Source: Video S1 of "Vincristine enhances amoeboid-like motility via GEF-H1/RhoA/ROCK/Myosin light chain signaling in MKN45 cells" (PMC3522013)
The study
The authors treat human gastric adenocarcinoma MKN45 cells with anti-cancer drugs that act on microtubules or DNA (vincristine, paclitaxel, cisplatin, etoposide), and test whether the drugs change the cells' invasive ability, shape, cytoskeleton and way of moving.

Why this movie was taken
It is the untreated control for films of cells given 15 µM vincristine. Cells were suspended in a 50% Matrigel mix, spread flat under a glass coverslip in a glass-bottom dish, and covered with medium containing 10% serum at 37°C. One panel, transmitted light only: differential interference contrast (DIC), ×100 objective, with no fluorescent marker, so grey shading shows optical relief and not a labelled protein. Images were taken every minute for 1 h; the movie plays 1 h in about 9 s, so many video frames are repeats or blends of the same image. No clock or scale bar is printed.

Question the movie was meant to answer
How do the shape, the edge and the position of an untreated cell in 3D Matrigel behave over an hour?

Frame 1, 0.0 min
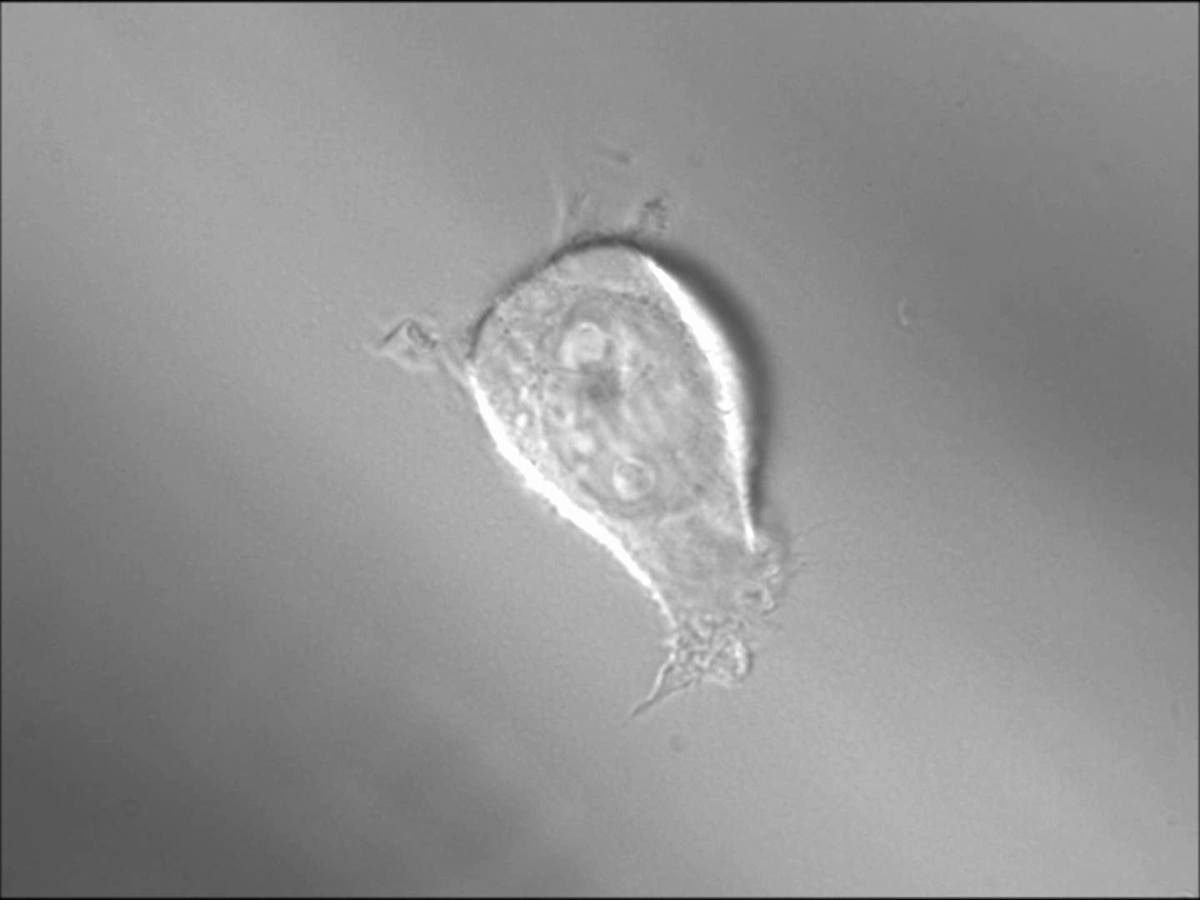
A single gastric adenocarcinoma cell sits in a soft basement-membrane gel and is already polarised, with its edge activity concentrated at one tapered end. The rounded body holds a large oval nucleus with two prominent round bodies, probably nucleoli, surrounded by granular cytoplasm with vesicles or other organelles. The flanks are smooth and steep, as expected where a contractile actomyosin cortex holds the membrane taut. At the tapered end the surface instead breaks into folded ruffles, fine hair-like projections and one longer pointed process, the architecture usually built by branched and bundled actin polymerising against the membrane. Smaller processes also reach into the gel from the broad end and one side; these could be exploratory protrusions or tethers left by an edge that has withdrawn, and one image cannot say which.

In other cells moving through matrix, actin-driven protrusion, integrin adhesion and myosin contraction move the body, while microtubules help keep protrusion to one side and restrain contractility by sequestering the RhoA activator GEF-H1. Vincristine depolymerises microtubules, so this untreated cell sets the baseline for shape, edge behaviour and displacement. The ruffled end is probably the front, but only later frames can show whether the cell advances that way.

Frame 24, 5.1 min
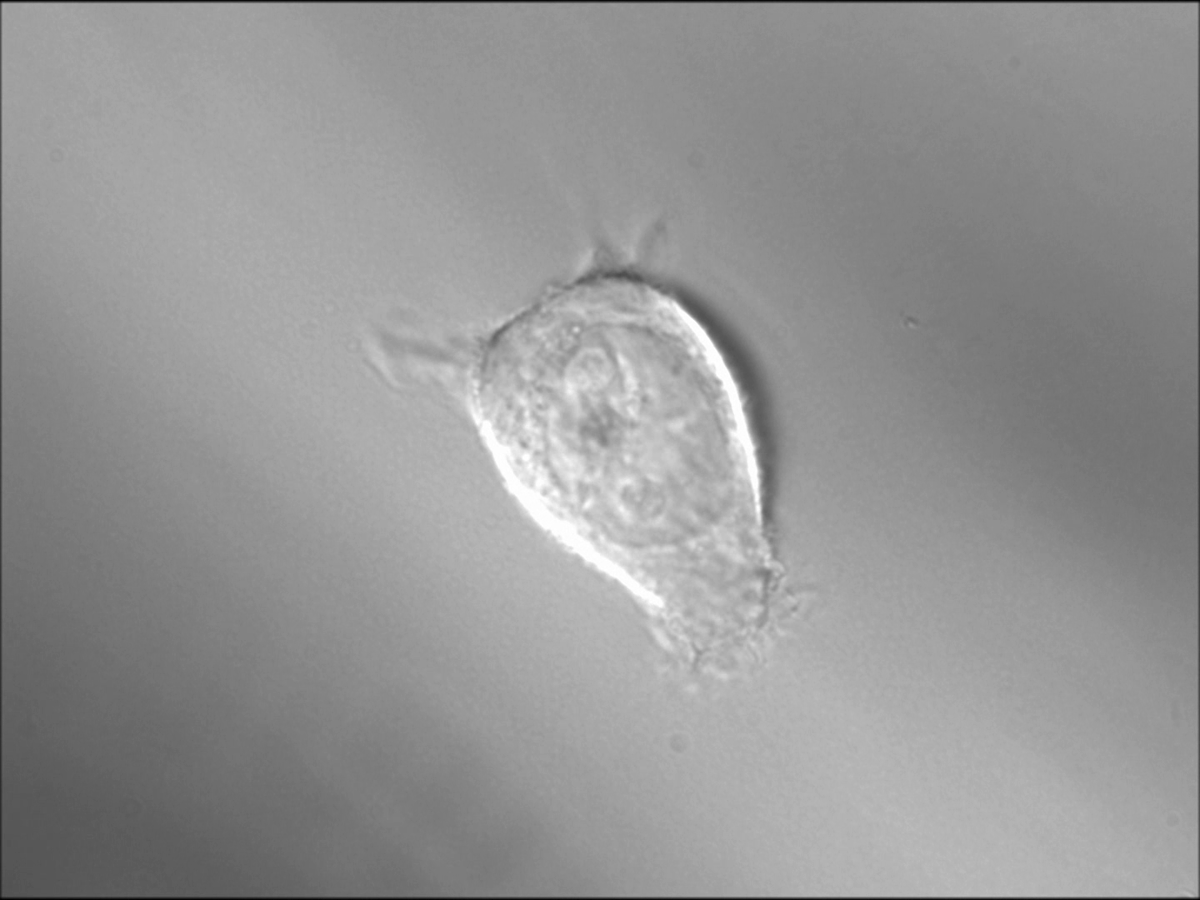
The cell is moving its body toward the ruffled end, mainly by bringing up the rear: the broad end and the nucleus both shift that way while the ruffled margin gains little ground. The body shortens and the neck thickens as the nucleus approaches it. A granule and the fine texture of the gel beside the cell move far less, so this is not stage drift. Rear actomyosin contraction probably drives it, though traction from the front could also pull the nucleus.

The front keeps remodelling without clear net advance. Its long pointed process persists until about 2.7 min, then is lost from view, and the folded ruffles give way to a fringe of short, fine projections, consistent with rapid actin turnover.

The side process changes from a kinked stub to a straighter strand, its far end staying in roughly the same place. This favours an anchored tether pulled straight by the departing body, although some active extension remains possible. Together these changes support the ruffled end as the front.

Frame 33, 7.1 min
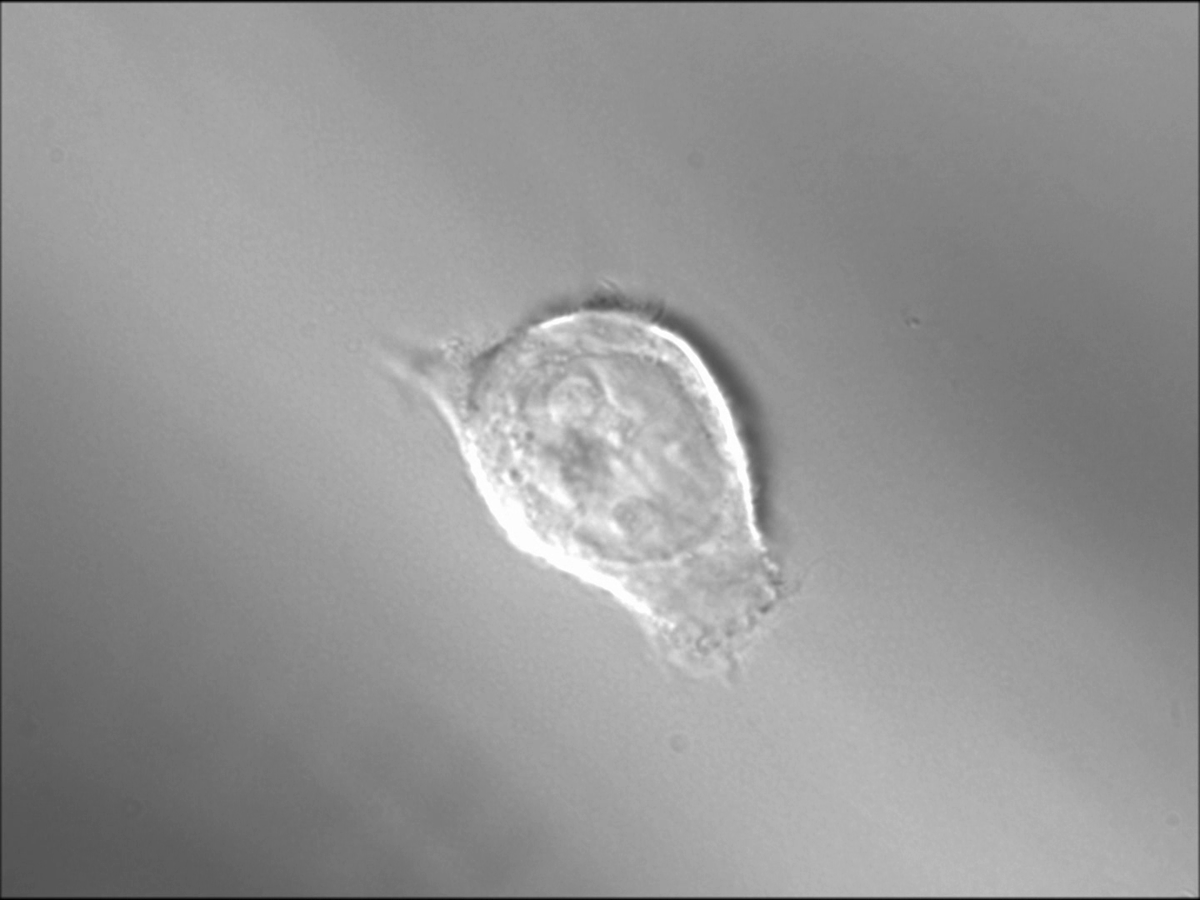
The cell is still pulling its rear forward faster than it extends its front, and its body now also leans toward the flank that carries the side process. The broad end and the nucleus, with both presumed nucleoli, move toward the ruffled end while the gel texture beside the cell stays put, and the nucleoli shift toward that flank as well. The front gains no clear ground, so the body becomes shorter and rounder.

The larger processes on the broad end disappear between 5.8 and 6.2 min, leaving short, fine bristles on a smoother rim. The cell has probably detached or withdrawn them as the rear cortex contracted, and the bristles could be retraction-fibre remnants or surplus membrane folded into microvilli. A small focus change could hide some of the processes, but not the rear's displacement.

The side process now merges with a concave flank as a tapered cone, its far end almost fixed. That shape supports an adhesion still holding the membrane under tension, which may also draw the body sideways. At the front, the fringe becomes a compact, lobed margin with fewer hairs, so actin probably keeps turning over there without producing net advance.

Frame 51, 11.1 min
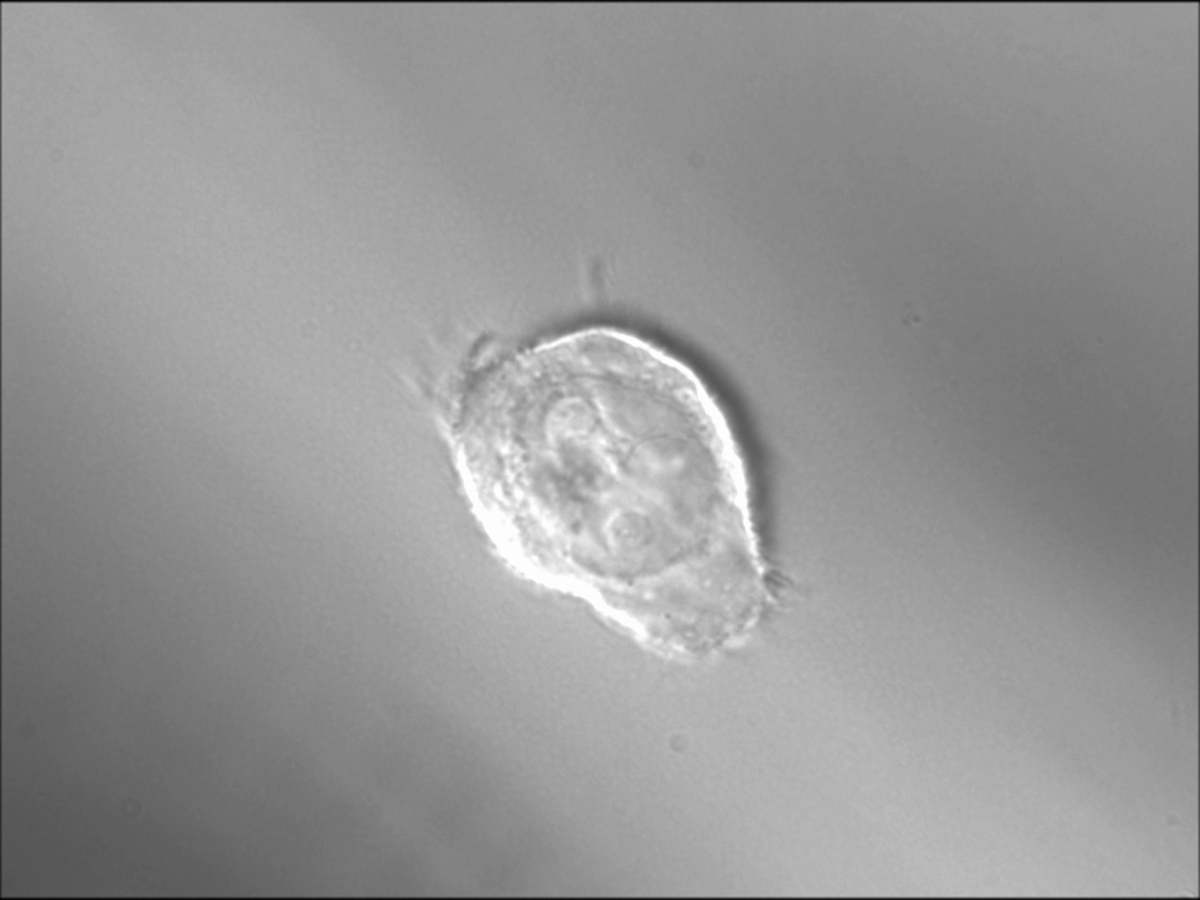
The cell is now contracting from both ends. The broad end and nucleus edge a little farther toward the presumed front, while that front pulls back slightly and rounds into a blunt lobe. Net translocation is therefore small: the cell is mostly shortening, which weakens the case for steady migration toward that end. Cortical myosin tension exceeding actin-driven protrusion is a likely cause, although weak front adhesion could also let the margin slip back.

The side tether gives way in stages. By 8.4 min its tapered cone has broken up into fine strands, and its flank then bulges outward, consistent with partial adhesion release. Beside the strands, a small hooked process becomes a folded loop by 10.4 min and is more compact by 11.1 min, so local actin remodelling or slack membrane remains there.

Front hairs come and go, ending as a tuft at one corner. A faint process at the broad end could be new or simply newly in focus.

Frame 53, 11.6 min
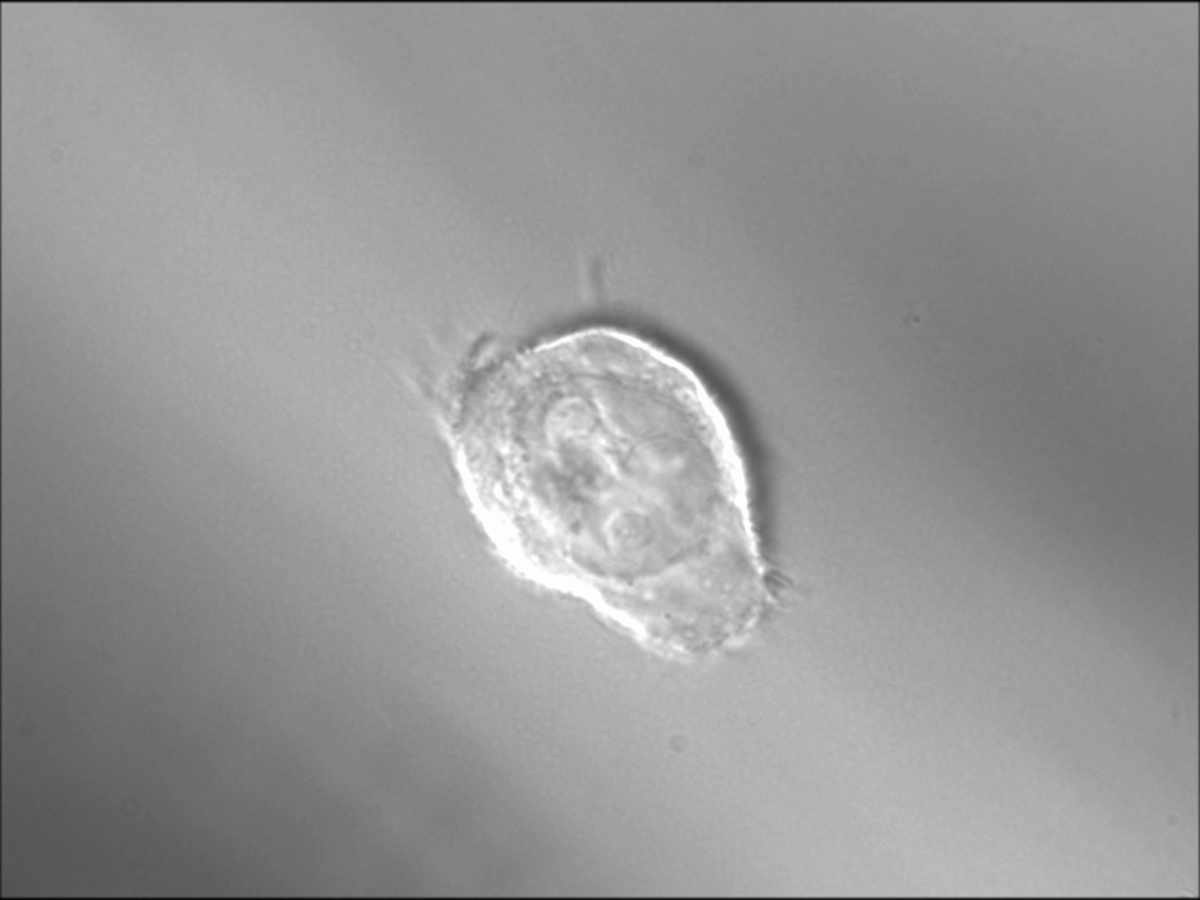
The cell shows no measurable change over this half minute: the blunt front lobe with its corner tuft, the nucleus, the side strands with their compact loop, and the faint process at the broad end all keep their shape and place. Because images were taken only once a minute, these frames probably repeat a single exposure, so the stillness does not show that contraction or actin turnover has paused. The shortened, rounded shape reached at 11.1 min therefore still stands as the latest state, and whether the front re-extends or the remaining side strands release has to be judged from the next new image.

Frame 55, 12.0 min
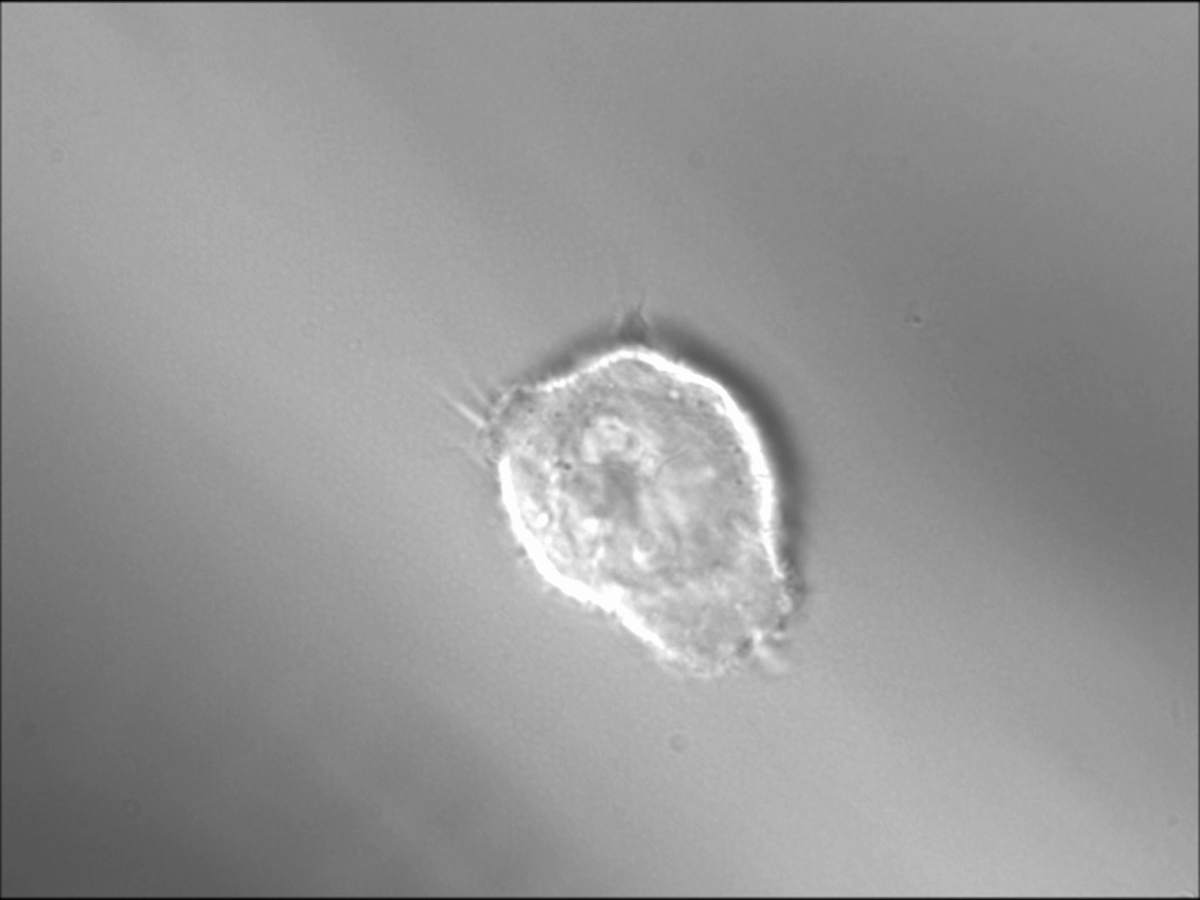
The cell lurches obliquely, away from its tethered side and toward the presumed front. In one image step its body shifts by nearly a tenth of its length, about five times the usual one-minute step so far: both flanks move away from the side strands, the rear comes forward, and the blunt front lobe gains less. The gel texture beside the cell keeps both its place and its focus, so neither stage drift nor marked refocusing explains the step. The nuclear outline nevertheless blurs, so the cell probably also tilted or shifted in depth. Sudden release of side adhesions, letting a stretched flank recoil, fits the direction better than steady front traction, although rear contraction could add the forward part and a longer unrecorded gap cannot be excluded.

At the side, the folded loop is gone and straight strands radiate from a small corner. They lie closer to the front than before, suggesting that old anchors released or new fibres formed. The broad end carries a short, dark cone with fine tips, possibly membrane under tension. At the front, a small bright fold replaces the hair tuft, consistent with actin remodelling.

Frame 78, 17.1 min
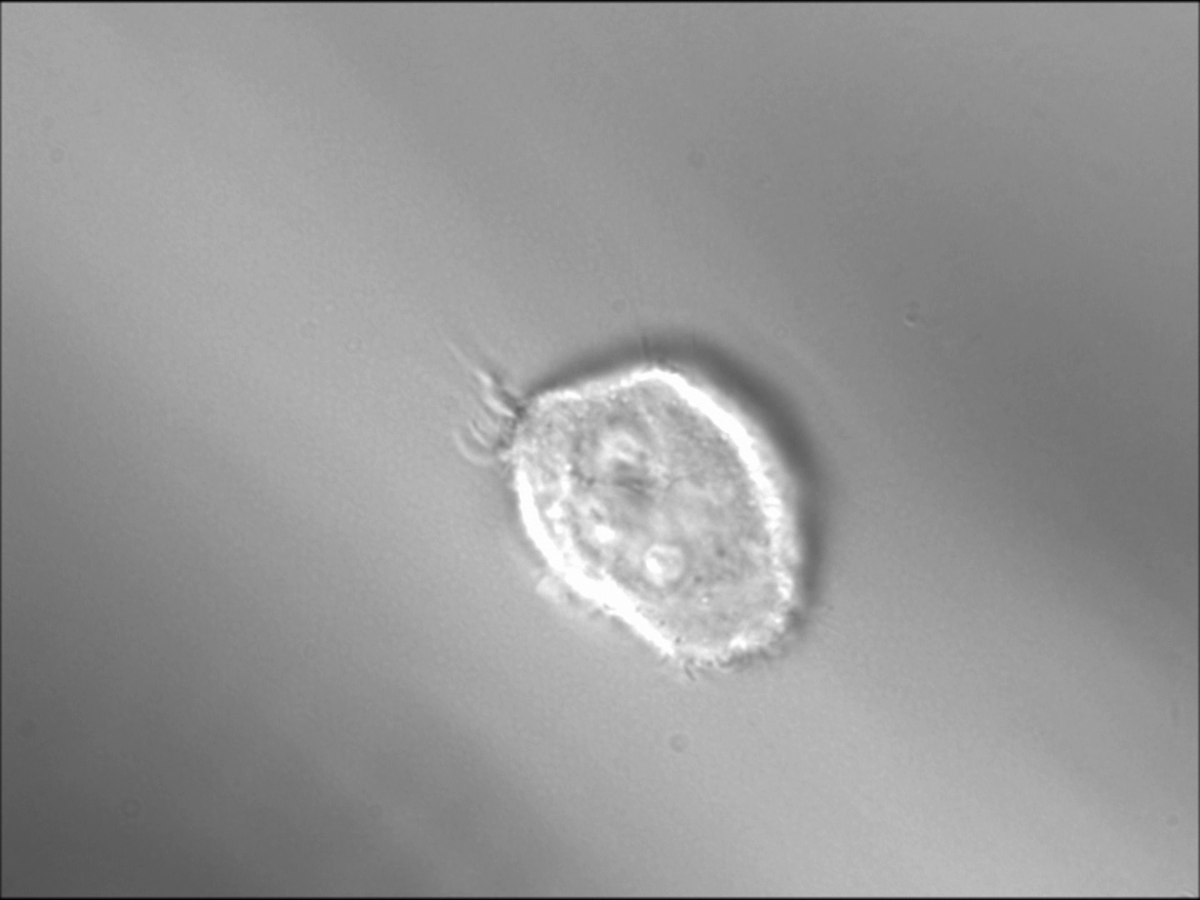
The cell has returned to rear-led shortening: the broad end and its adjoining flanks move toward the presumed front, while the front tip stays nearly in place and finally draws back slightly. The gel texture beside the cell is fixed, so the body really shifts, but the abrupt lurch at 12.0 min is not repeated. The concave neck fills out and the cell becomes a smoother oval, probably because cortical tension gathers the body behind a weakly protruding front.

The dark cone at the broad end shrinks to a small knob by 14.7 min and is then lost, consistent with its release or withdrawal. At the side, strands are still long and straight at 16.2 min; by 17.1 min the corner has pulled back and they curl. They are probably retraction fibres gone slack after some anchors let go, though actively bending filopodia could look similar.

The front's bright fold gives way by 13.8 min to short bristles, so its edge keeps remodelling without building a lasting protrusion.

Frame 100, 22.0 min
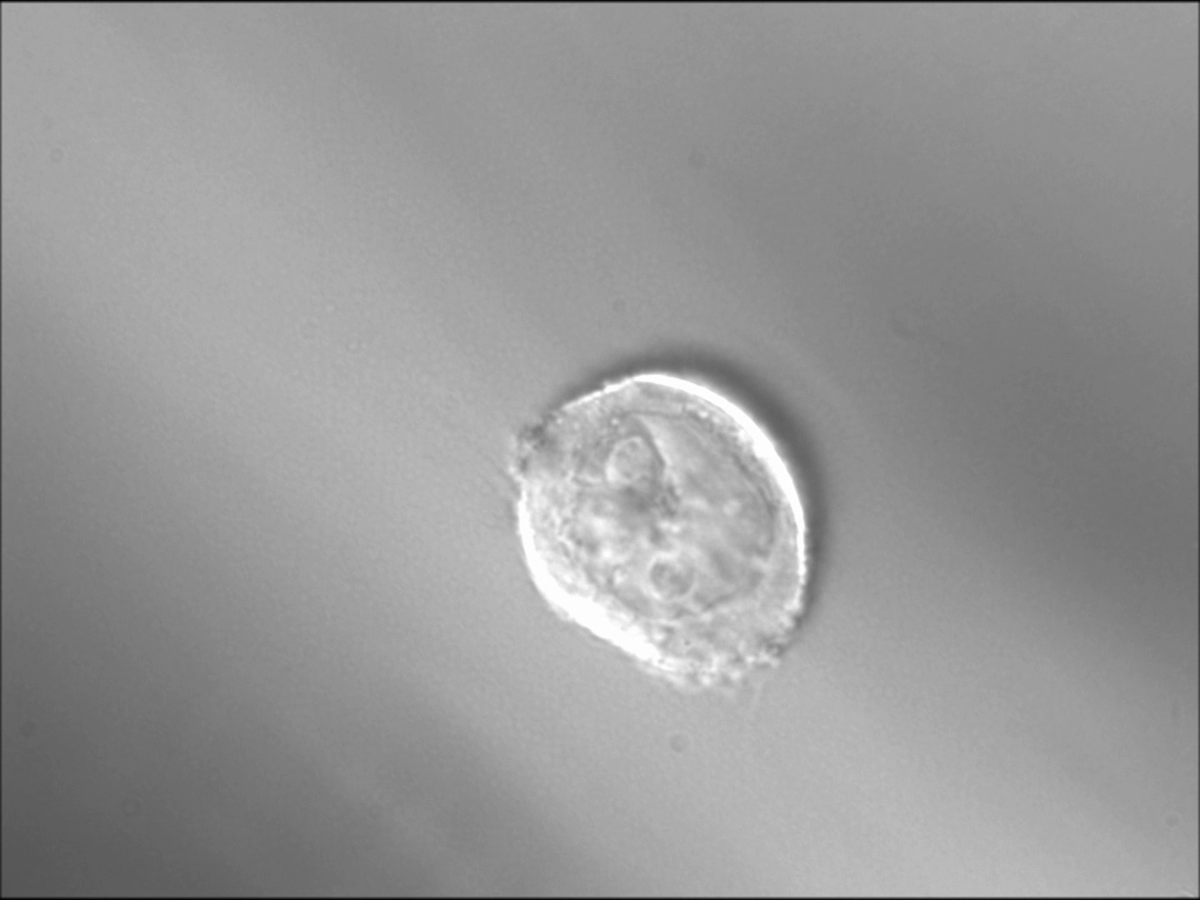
The cell has largely stopped gathering its rear and is putting its activity into the front margin. The rear rim and nucleus hardly move after 18.0 min relative to the surrounding gel, and the body settles into a rounder shape. Contraction is probably balanced for now by the cell's resistance to further compression.

At the front, the bristled rim becomes a broader, folded fringe, and a thin process extends from one corner at 20.4 min, is still out at 21.1 min and is faint by 22.0 min. This suggests renewed actin assembly, probably a bundled filopodium beside ruffles, but still not real advance: most of the small forward gain coincides with refocusing between 17.1 and 18.0 min.

The side strands look straight again by 19.6 min, so the slack inferred at 17.1 min was partial or temporary. They then shorten to stubs and nearly vanish, leaving a knobby patch, consistent with final detachment and retraction. The refocused nuclear outline shows a sharp internal line, possibly an envelope fold.

